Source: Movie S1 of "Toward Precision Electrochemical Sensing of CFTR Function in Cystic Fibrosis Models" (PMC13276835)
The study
The authors build a screen-printed electrode carrying silver nanoparticles to measure chloride in fluid from the apical side of airway epithelial cultures. The cells come from nasal brushings of people with cystic fibrosis carrying different CFTR variants, and cultures are left untreated or given the modulator combination elexacaftor/tezacaftor/ivacaftor.

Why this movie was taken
It documents the cell model, not the sensor. Nasal cells were expanded on irradiated mouse 3T3 feeder cells with a ROCK inhibitor, then grown on porous supports with the apical side exposed to air, to differentiate into mucociliary pseudostratified respiratory epithelium. The movie is a single greyscale field of the cell layer, apparently transmitted light without a fluorescent marker. The genotype, drug treatment, microscope, frame interval and duration are not stated. The printed scale bar reads only "100 pixel", so the physical scale is unknown.

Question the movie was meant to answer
Do the cultures show visible features of a differentiated airway epithelium, including any ciliary activity, and if so where in the field?

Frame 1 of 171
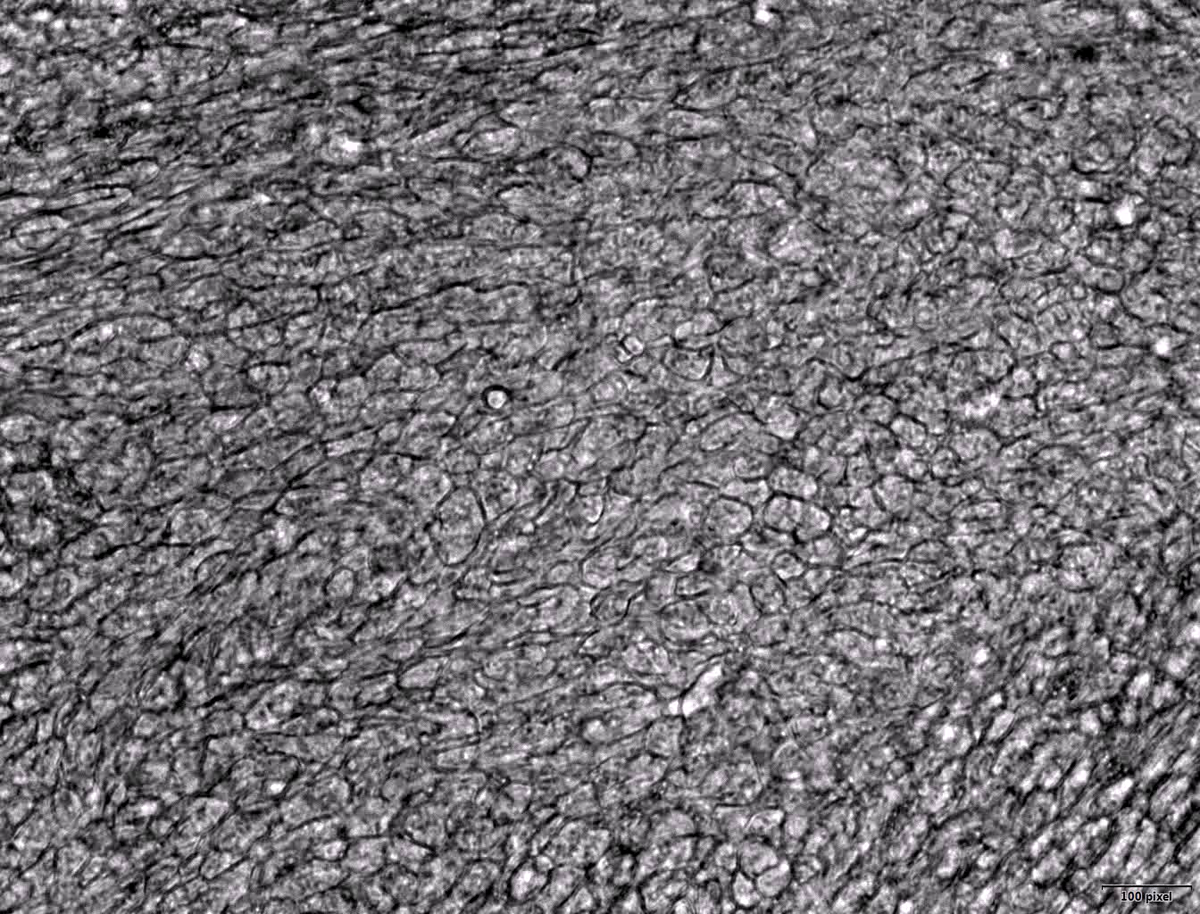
The nasal cells have built a continuous, tightly packed sheet, the barrier on which airway clearance depends. In a differentiated respiratory epithelium, basal cells sit on the support and renew the layer, secretory cells release mucins and fluid, and multiciliated cells each carry hundreds of dynein-driven cilia that typically beat several times a second to move mucus. CFTR in the apical membrane passes chloride and bicarbonate, which helps keep the surface liquid deep enough for that stroke; when CFTR fails, mucus dehydrates and cilia are hampered even though their motors are intact. The movie tests whether this culture has matured far enough to beat, and where.

In this frame the sheet is confluent, with cell borders meeting and no open gaps. Compact, cobblestone-like cells fill much of the middle, while elsewhere cells are elongated and lie in parallel streams, probably reflecting crowding or local tension, or a less differentiated state. Overlapping outlines suggest several levels of cells or nuclei, as expected of pseudostratified tissue, but the focal plane also shapes this view. A few bright round bodies are perhaps shed cells or mucus droplets. Individual cilia are not resolved, so a still cannot identify multiciliated cells; rapid, localised flicker over fixed cell borders would be the evidence.

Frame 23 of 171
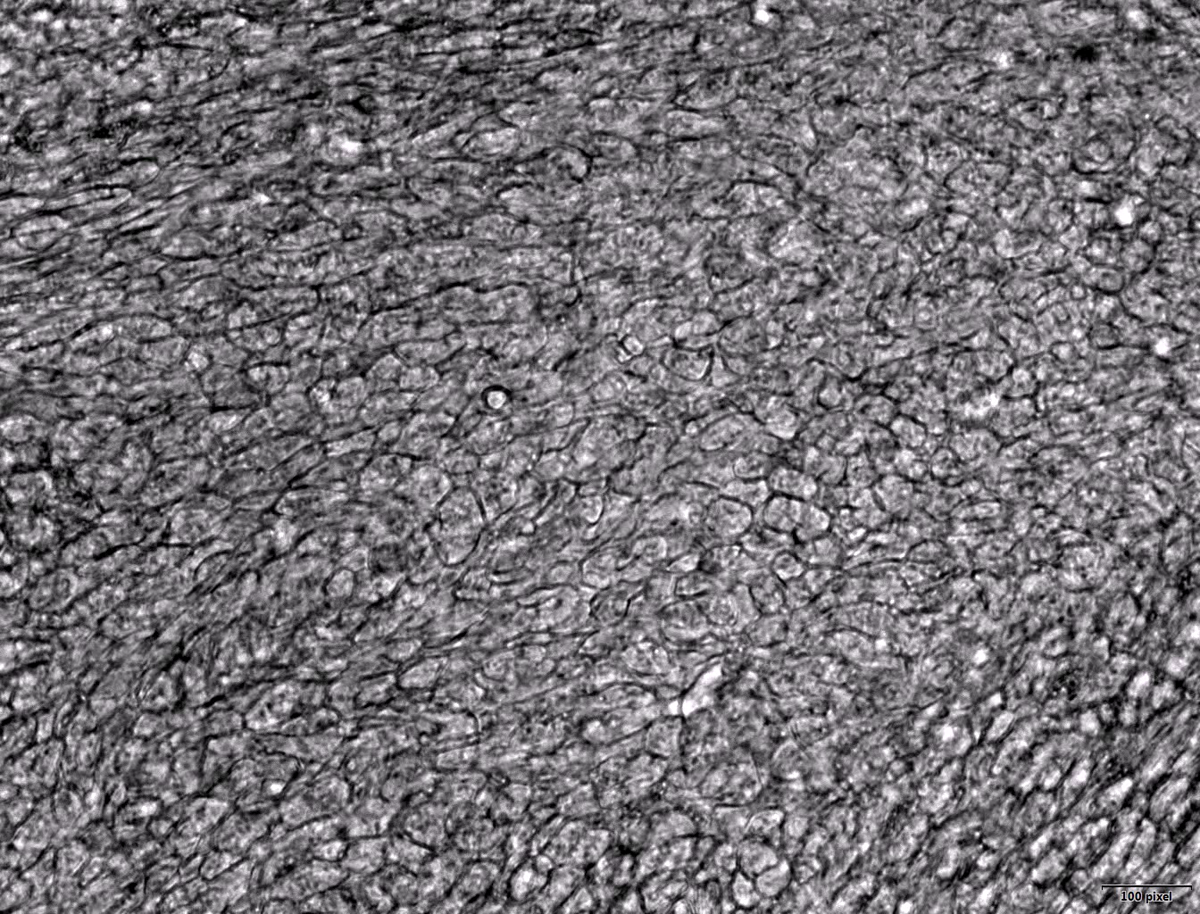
Multiciliated cells are very probably beating at scattered sites in this sheet, while the sheet itself holds still. Small patches, mostly about half the width of a compact cell, brighten and fade again and again over fixed cell borders. One lies in a compact cell just below the ring-like bright body and peaks about every six frames, near frames 8, 14 and 19; another beside the bright elongated body peaks about every three. Flicker this fast, local and repeated is what sweeping ciliary tufts produce in transmitted light, and most neighbouring cells stay quiet, as expected where ciliated cells sit among secretory, basal or immature ones.

Cell borders, the cobblestone patch and the elongated streams keep their places, with no visible division, extrusion or neighbour exchange. The bright round bodies do not drift, so no surface current carries them. They may be stuck in mucus, attached or lodged within the layer, or the tufts nearby may be too sparse to move them.

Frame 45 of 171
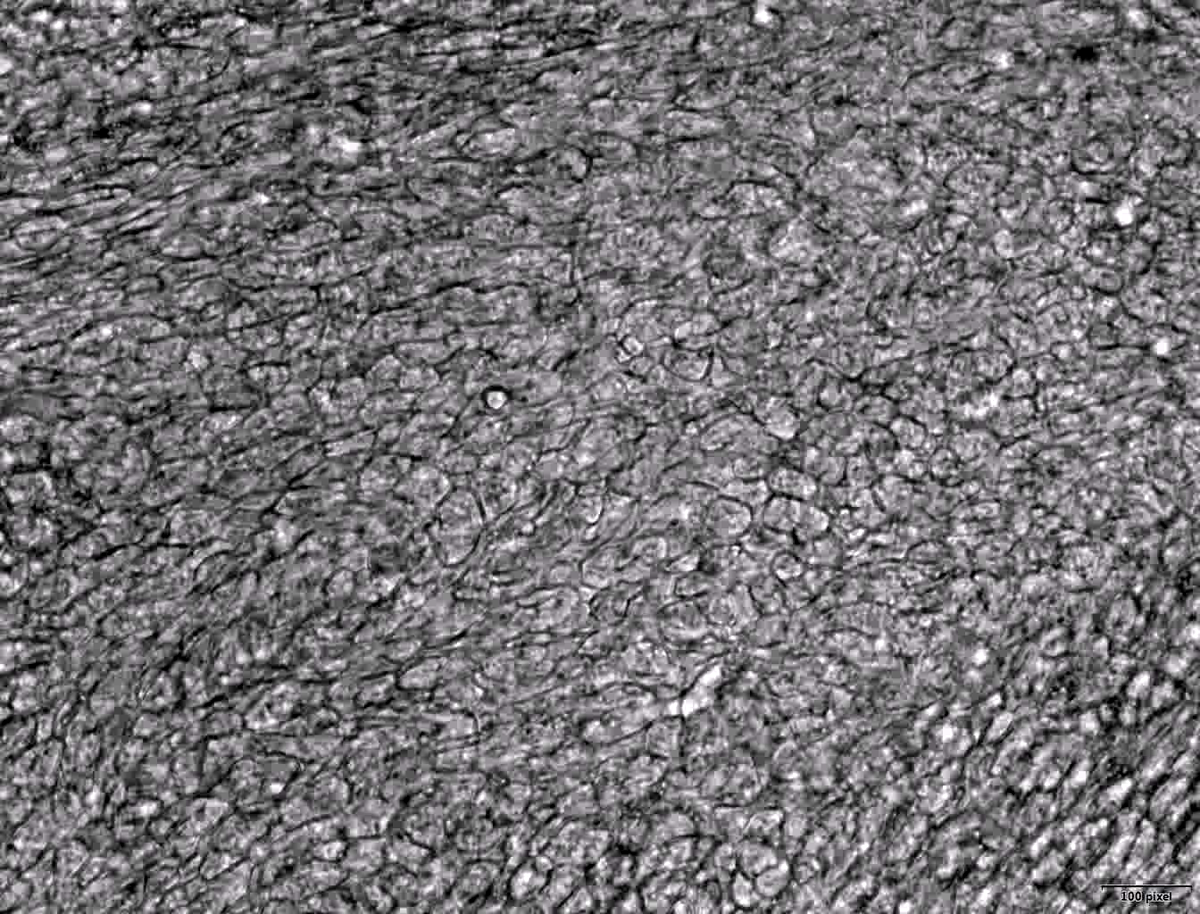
The same cells go on beating, and the sheet around them still does not rearrange. The patches seen earlier flicker again in place, including the one below the ring-like body, which peaks near frames 26, 33 and 39, and others among the elongated cells. Recurrence in the same cells argues for fixed ciliary tufts rather than passing debris or image noise. Interior texture elsewhere softens in blocks, as video compression would produce, but that shared loss does not follow single cells as the flicker does.

In other airway cultures, layers pass from a migratory, fluid-like state to a jammed one as they differentiate, and faster-moving cells are more elongated [PMC13213797]. Here elongated and compact cells are equally still, but that cannot show which state they are in. Nasal cultures beat at about 5 to 17 times a second when warm [PMC12193728]; if each flicker cycle is one such stroke, this interval lasts a second or less, far too short for crawling to show.

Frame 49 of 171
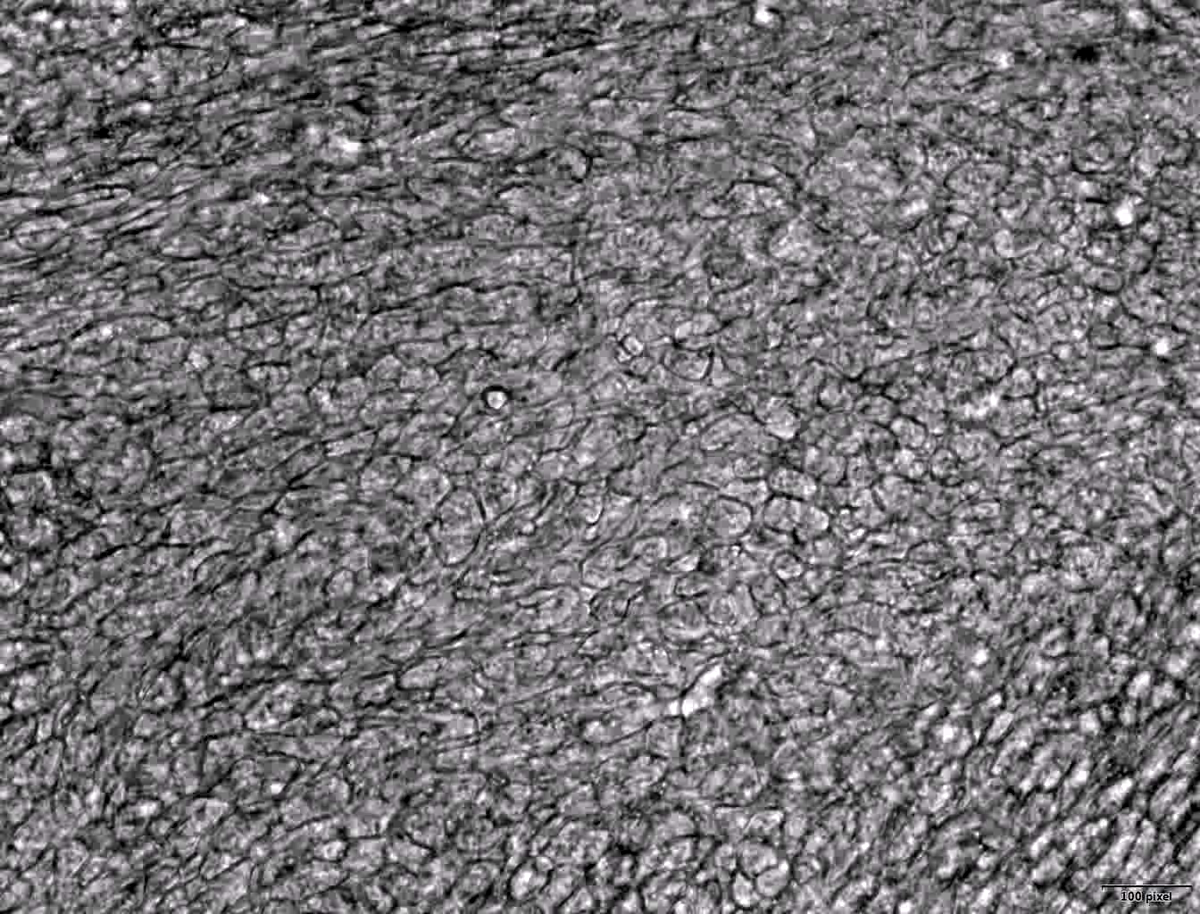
Ciliary beating continues through these few frames at sites already marked by flicker. The compact cell below the ring-like body, the patch beside the bright elongated body and one between the cobblestone and corner cells all change more than their surroundings, while borders, neighbours and bright bodies stay fixed. Four frames are too few to establish a rhythm alone, but the sites match those that flickered repeatedly before.

Beside the cobblestone patch, comb-like striations fill the space along one curved cell border and keep their spacing from frame to frame. Striations that stay put are not sweeping cilia; they could be surface folds, fixed projections or image texture. Any flicker there is too faint over this interval to separate from noise.

Interior texture is somewhat softer by frame 49 across cells of all shapes, so compression can hide weaker strokes. The layer is therefore a mosaic of clearly beating cells and cells whose state is unknown.

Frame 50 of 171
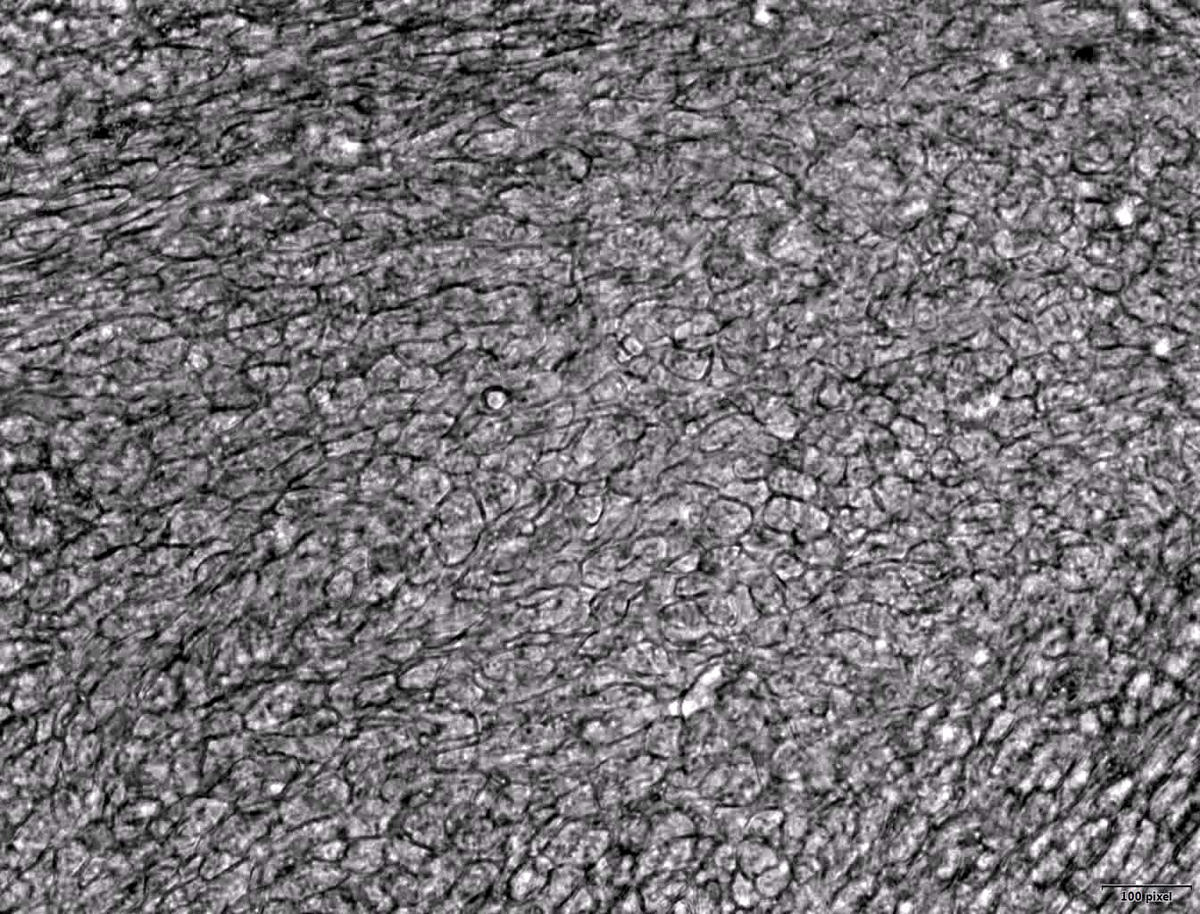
The epithelium keeps its architecture over this single step, with the same borders and contacts around the large rounded cell and the ring-like bright body, and no sliding, shedding or surface flow. One step cannot reveal a beat, because a stroke needs to be followed through several frames.

Fine texture inside many cells sharpens all at once, across compact and elongated shapes, which points to the video redrawing its whole image rather than to cilia. On top of that shared change, the sites already seen flickering still change somewhat more than the rest, most clearly in the compact cell below the ring-like body. That excess fits cilia caught in a different part of their stroke when the picture was redrawn. Since the redraw would not follow the outline of one cell, it does not account for these patches, and the earlier reading of scattered beating cells stands.

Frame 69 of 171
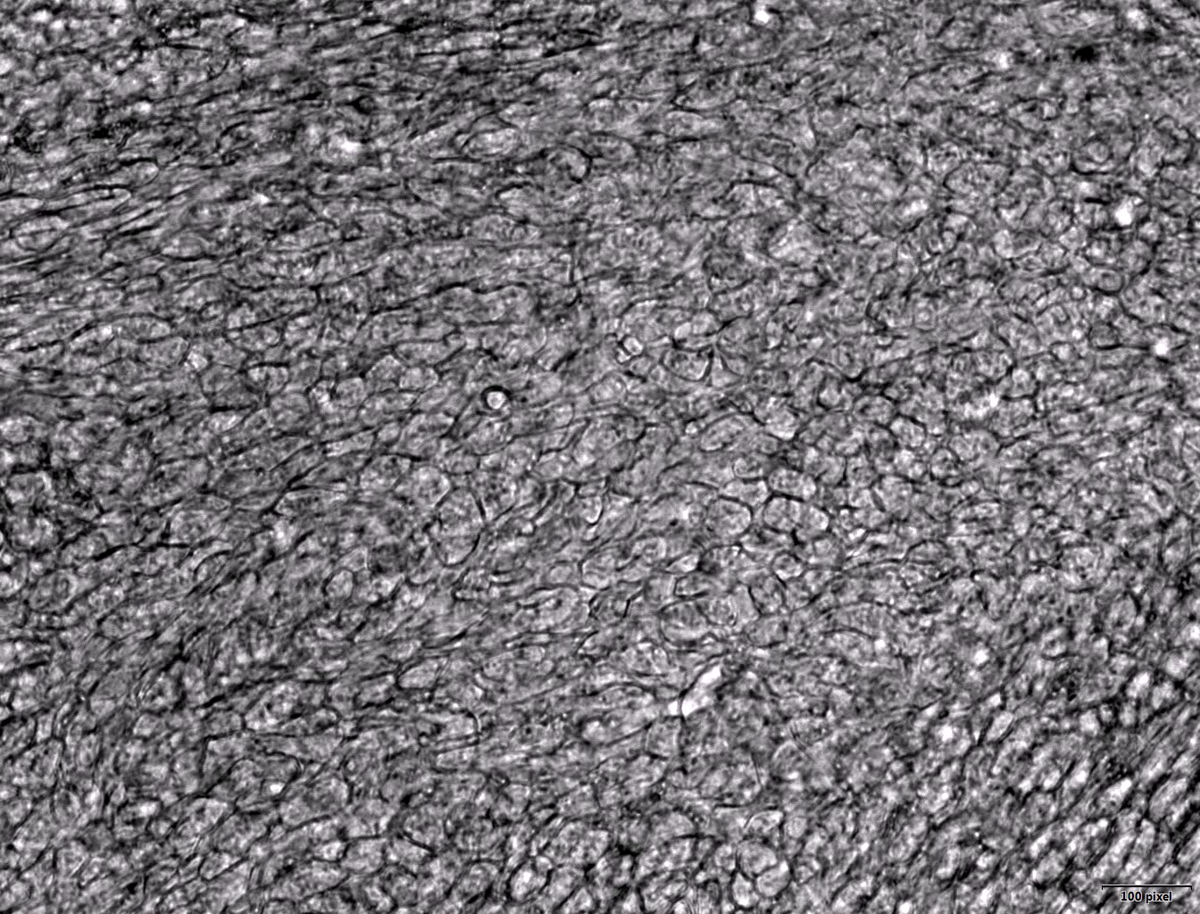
Multiciliated cells keep beating, each at its own rhythm. The compact cell below the ring-like body peaks near frames 50, 57 and 64; an elongated cell further from the cobblestone patch peaks about every five frames; and a patch between the cobblestone and corner cells takes about ten. Unequal rhythms without a shared phase argue against lamp flicker or vibration, which would affect all cells together. Some slower rhythms may be distorted by the frame rate.

Tissue-scale clearance needs neighbouring tufts to stroke in a coordinated direction, and isolated, unsynchronised sites would push little. This may help explain why specks near the corner cells do not drift, though sticky mucus or attachment could also hold them.

The corner cells look brighter with broad dark margins, probably because the layer is thicker or domed there, or lies off the focal plane. They show little flicker, so they may carry few cilia or have them out of focus. The comb-like striations stay fixed.

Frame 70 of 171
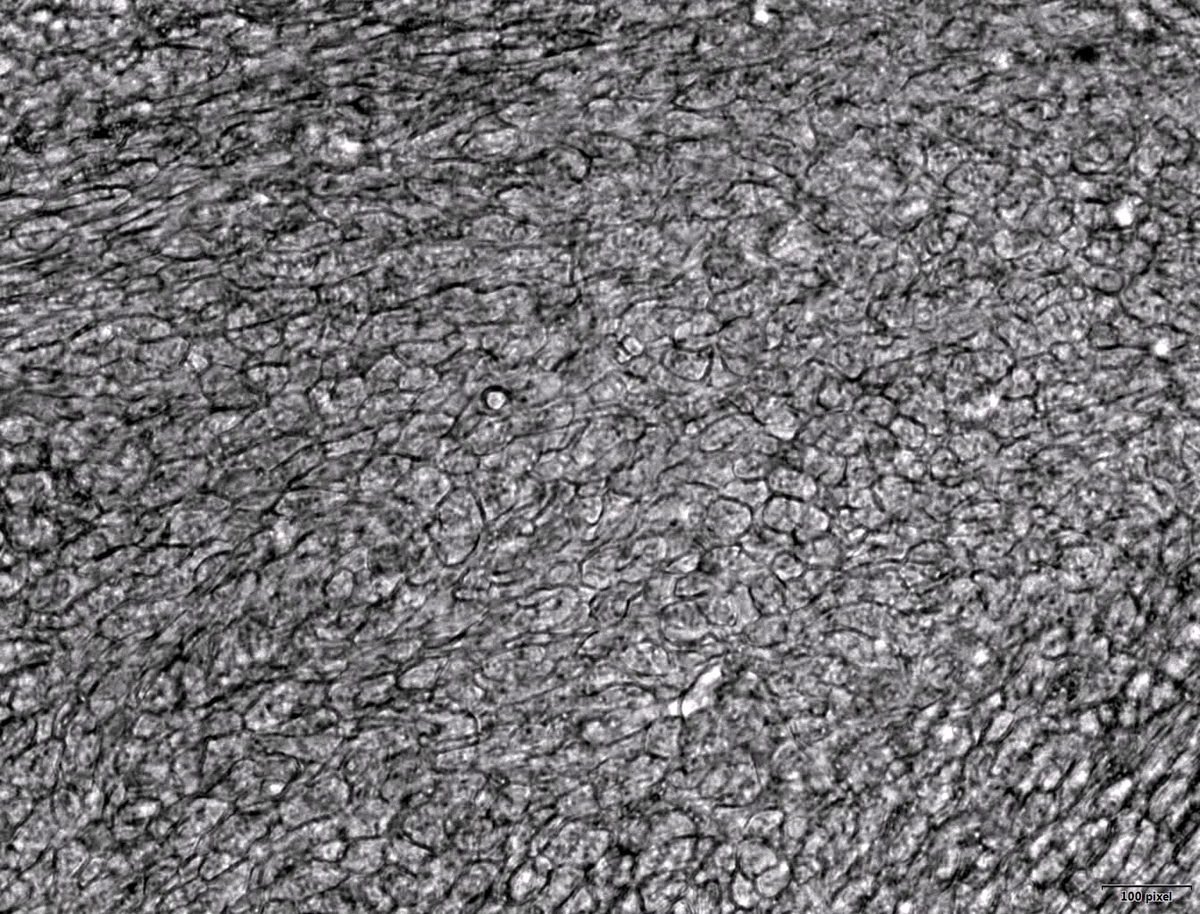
The sheet does not rearrange over this single step: the large rounded cell, the cobblestone cells and the elongated cells keep their borders, and the ring-like and bright elongated bodies stay in place. Fine grain is redrawn across compact and elongated cells alike, as at frame 50, which is a refresh of the compressed video.

Alongside that shared change, a mosaic is visible. An elongated cell further from the cobblestone patch and a cell at the patch's edge, both already seen flickering, change between three and four times as much as typical tissue, while the paired rounded cells barely differ from it. That contrast is what multiciliated cells among quiet neighbours should give. One step cannot set a rhythm, but it agrees with the repeated flicker at these same sites before it, and so with cilia caught at a new point in the stroke.

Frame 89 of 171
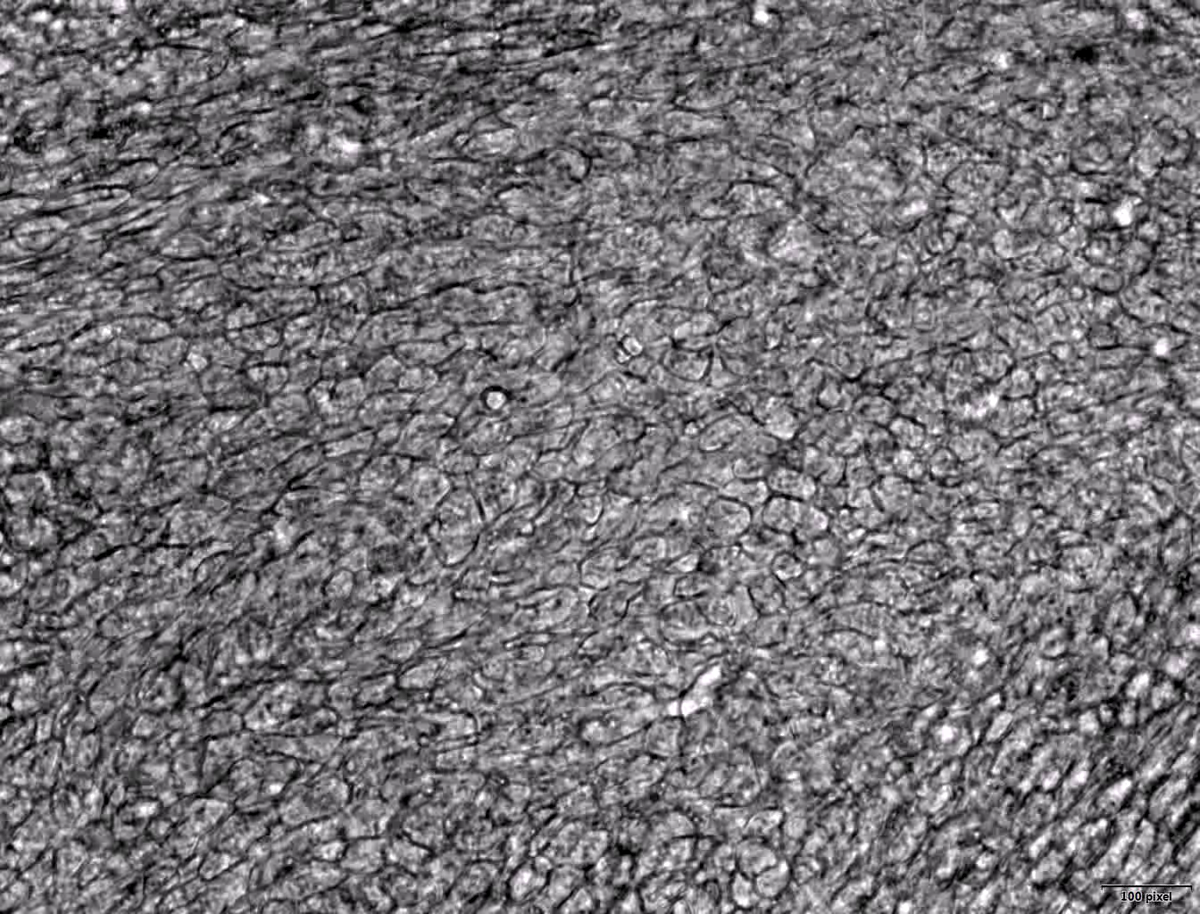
Beating goes on at the same sites while the rest of the sheet holds its arrangement. The compact cell below the ring-like body peaks near frames 72, 77 and 84, and the slower patch between the cobblestone and corner cells near 77 and 86. Faint flicker also borders the ring-like body, yet neither that body nor the bright elongated one rocks noticeably. Tufts beneath or beside them may be too few or too weakly coupled to move them, or the bodies may lie within the layer.

No cell visibly swells, shrinks or rounds up to leave. If the flicker is beating at the usual several strokes a second, the interval is only seconds at most, so this says little about osmotic balance or about chloride and fluid transport through CFTR.

Grain softens between image refreshes across all cell shapes, which dulls weak strokes, but the stronger flickers continue through it. The striated curved border stays in place.

